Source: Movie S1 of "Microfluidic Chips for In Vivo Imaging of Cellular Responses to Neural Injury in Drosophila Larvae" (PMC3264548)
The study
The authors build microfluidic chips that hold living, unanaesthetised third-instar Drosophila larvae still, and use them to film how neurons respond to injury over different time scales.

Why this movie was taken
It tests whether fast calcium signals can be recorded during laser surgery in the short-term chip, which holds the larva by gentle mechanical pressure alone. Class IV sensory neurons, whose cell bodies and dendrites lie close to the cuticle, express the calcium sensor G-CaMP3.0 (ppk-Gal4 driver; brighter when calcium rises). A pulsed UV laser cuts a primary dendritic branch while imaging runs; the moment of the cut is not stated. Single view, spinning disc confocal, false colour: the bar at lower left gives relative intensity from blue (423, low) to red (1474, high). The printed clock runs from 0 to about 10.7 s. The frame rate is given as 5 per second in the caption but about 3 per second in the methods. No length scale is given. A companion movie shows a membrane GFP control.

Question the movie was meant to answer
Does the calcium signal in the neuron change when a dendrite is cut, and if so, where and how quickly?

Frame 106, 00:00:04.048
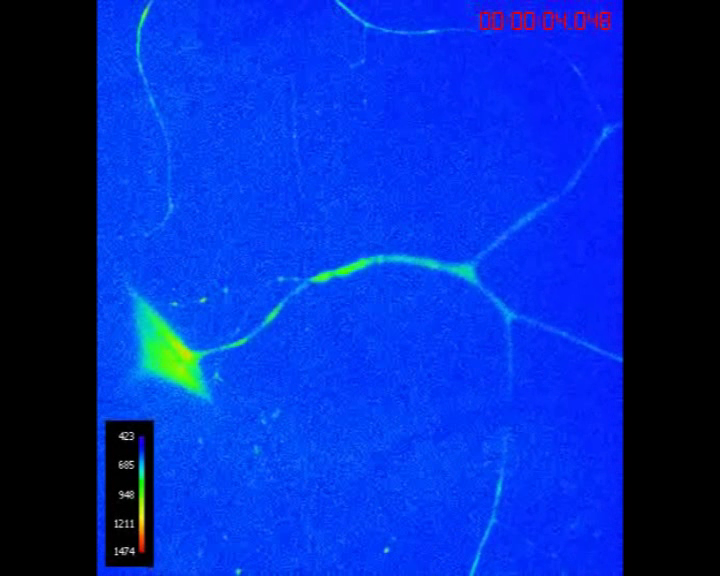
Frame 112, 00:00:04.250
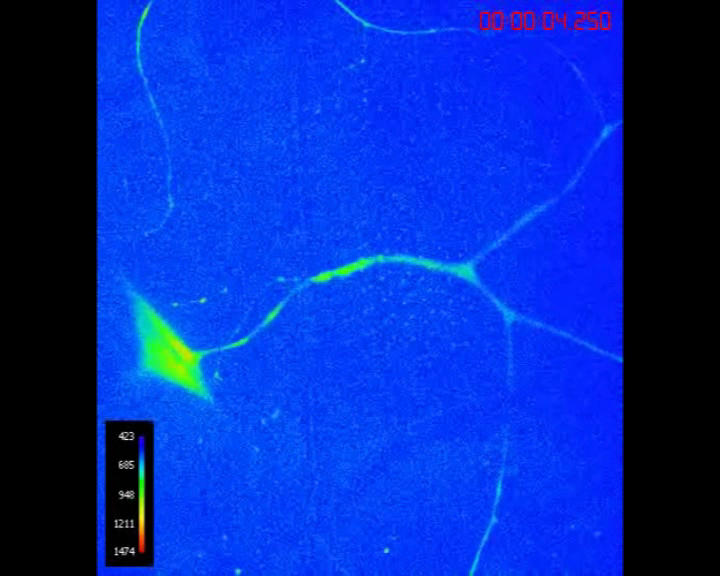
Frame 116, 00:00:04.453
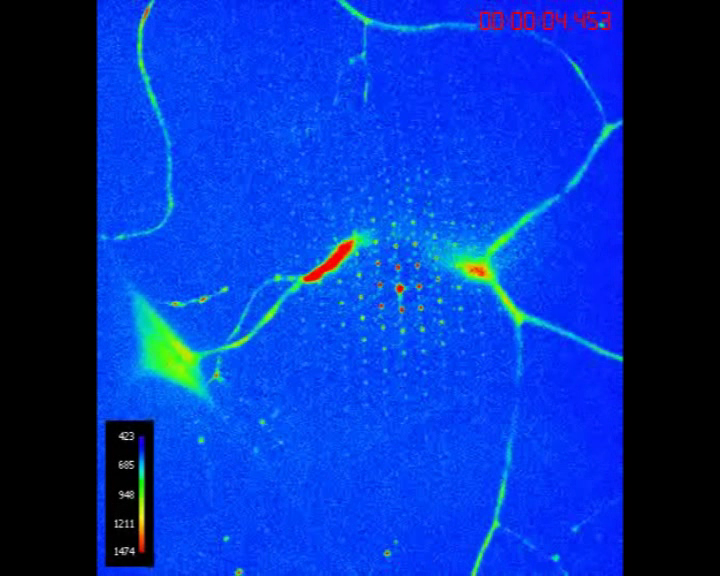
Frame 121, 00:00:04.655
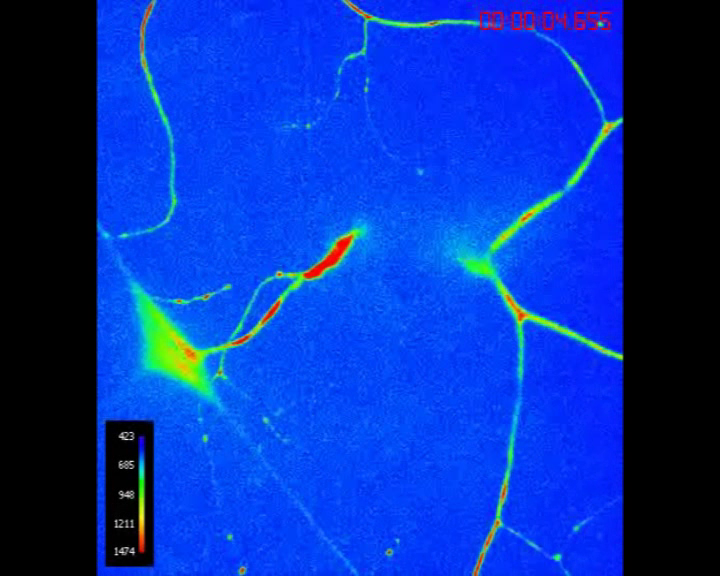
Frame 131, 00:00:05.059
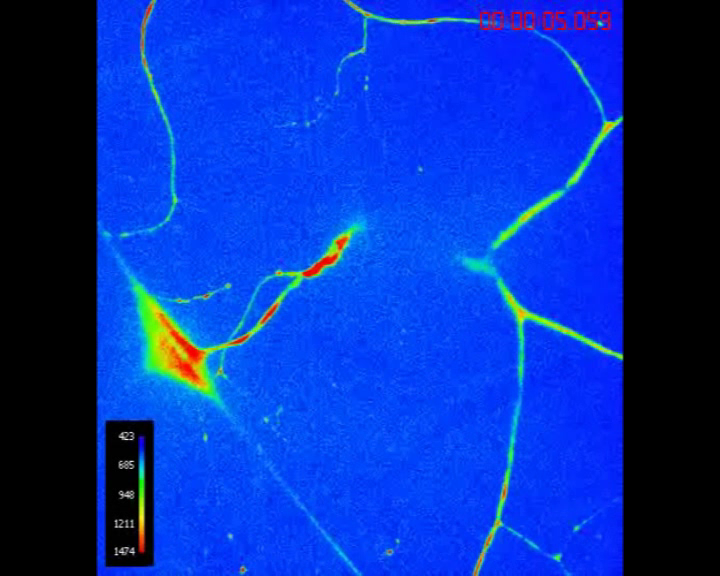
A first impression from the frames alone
Calcium signal does not fall steadily with distance from the wound; distant stretches become hotter than nearer ones. Seen: at 4.655 to 5.059 s the far part of the descending branch and the far part of the dendrite on the soma side reach higher levels than the stretches nearer the wound or soma. Established: calcium diffusing from a wound should decline with distance. Inference: electrically triggered entry with uneven channel density, or thicker distal stretches carrying more sensor, could produce remote hot spots. Some of these stretches were already brighter before the cut, so fractional change matters more than displayed level.

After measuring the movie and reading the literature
Far dendrite hot spots mostly mirror prior brightness
In one fly sensory neuron filmed while a dendrite was cut, two of the three far stretches that looked hotter than nearer ones had been brighter beforehand and rose by a similar factor along their length; in part of the third, dim baseline and a likely focus change prevent a firm answer.

Untested first: there is one calcium movie, one cell and one cut. Channel knockdown, a reference dye and faster or volume imaging cannot be supplied here, so cause is inferred.

The reader saw that, after the cut, far stretches of dendrite become hotter than nearer ones. As a description of the display this holds in all three named places. In bar units the descending detached branch at 4.655 s starts at 2052, dips to 446 and climbs to 2853 at the field edge. A synthetic control shows the conversion is sound below clipping.

The reader also named the deciding test: divide by baseline. In two of the three flagged branches, the pre-cut profile has the same shape. On the descending branch, level after the cut is proportional to level before it (slope 1.06, r 0.99) and variation along it falls from 52% to 9%; on the soma-side branch from 69% to 13%. With other bins and windows, single-image variation is 7-28% and 12-26%, while baseline noise alone gives 11-14% and 7-13%. Far hot spots there are mainly bright stretches made brighter by a similar factor.

Results against a simple uniform rise: the descending ratio increases mildly outward at 4.655 s (rho 0.63-0.89); one nearer stretch has barely risen in the first cut image; and three of six traced branches are not flat, including the outer upper branch with ratios of 14-25. That stretch was very dim beforehand and stays 7-14 times brighter at the end, which suggests a focus change, though its width did not narrow. In the GFP control, cutting alone makes the ratio vary by 14-39% along a branch.

What survives: the fractional rise does not decline with distance along the descending branch, and the soma-side dendrite is about half risen or more while the soma is unmoved. This fits electrically spread entry through the membrane; sensor saturation and 0.2 s sampling limit the inference. The wound stump itself rises first and strongly, so a local contribution is likely.

The paper says the signal spreads along both compartments and shows this cell in Fig. 2A, but plots only cell bodies. The nearest work, PMC8390926, reports near-simultaneous, arbor-wide calcium rises after laser damage to the same neurons, reduced by Ca-alpha1D knockdown; heat gives a similar pattern, and severing requires L- and T-type channels. The flagged contrast is mostly baseline brightness, and the underlying response is known.

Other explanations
1. Uneven channel density giving true remote hot spots: not needed on the descending and soma-side branches, where leftover variation is close to baseline noise and no larger than in GFP; about 0.1 there. Not excluded for the outer upper branch or the mild outward rise on the descending branch.
2. Focus change at the cut: cannot make the general rise but can make local ratios. About 0.6 for the outer upper branch: very dim F0, last images still 7-14 times F0 against about 4-5 nearer the wound, and peak/late flat (1.6-2.2). Against: its profile width did not narrow, it went from 3.8-5.3 to 5.4-6.5 pixels, although width is unreliable on so dim a baseline.
3. Sensor saturation hiding a real decline: about 0.15. The lateral branch reaches ratios near 13, above the descending 5-6.5.
4. Clipping or compression: under 0.05.
5. Diffusion from the wound as sole cause: under 0.1; predicts a falling fractional rise on the descending branch, not seen. The proximal stump does rise first and most (ratios about 12, bins near full in the first image), so a local wound contribution is likely.

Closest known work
Nearest: PMC8390926 (opened). Same: class IV neurons, focused laser damage to dendrites, GCaMP6f; responses throughout the arbor, 'even to regions distant and distal from the stimulus', near-simultaneous, over 2 mm/s, reduced by Ca-alpha1D RNAi, attributed to electrotonic spread. Differs: 405 nm lesion rather than a full cut; no profile along a single branch in the passages read.
PMC4786431 (opened). Same: L-type-dependent transients over the whole dendritic tree, simultaneous proximal and distal, slower soma. Differs: heat, ratiometric sensor, no cut.
PMC11379402 (opened). Same: UV laser severing of class IV dendrites, soma and dendrite rise, L- and T-type channels required. Differs: slight global first-frame rise, then a wave across the soma; analysis centred on the soma.
Left as new: only the branch-by-branch normalisation of this one movie, a detail rather than a finding.

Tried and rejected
Clipping and chroma subsampling as source of the profile. Branch displacement: paths retraced in each image gave the same pattern. Bin number and window width: reduction in variation persists, but with 12 bins the ratio CV reaches 0.28 and 0.26. The path from the upper fork to the top edge was dropped: its baseline trace left the neurite. GFP traces of a check mis-snapped and were replaced. Late-image reference: peak/late 1.3-2.1 descending, slightly higher outward, 1.3-2.0 soma-side; calcium is still raised then. Speed in micrometres not calculated: the Fig. 2A bar length is not stated.

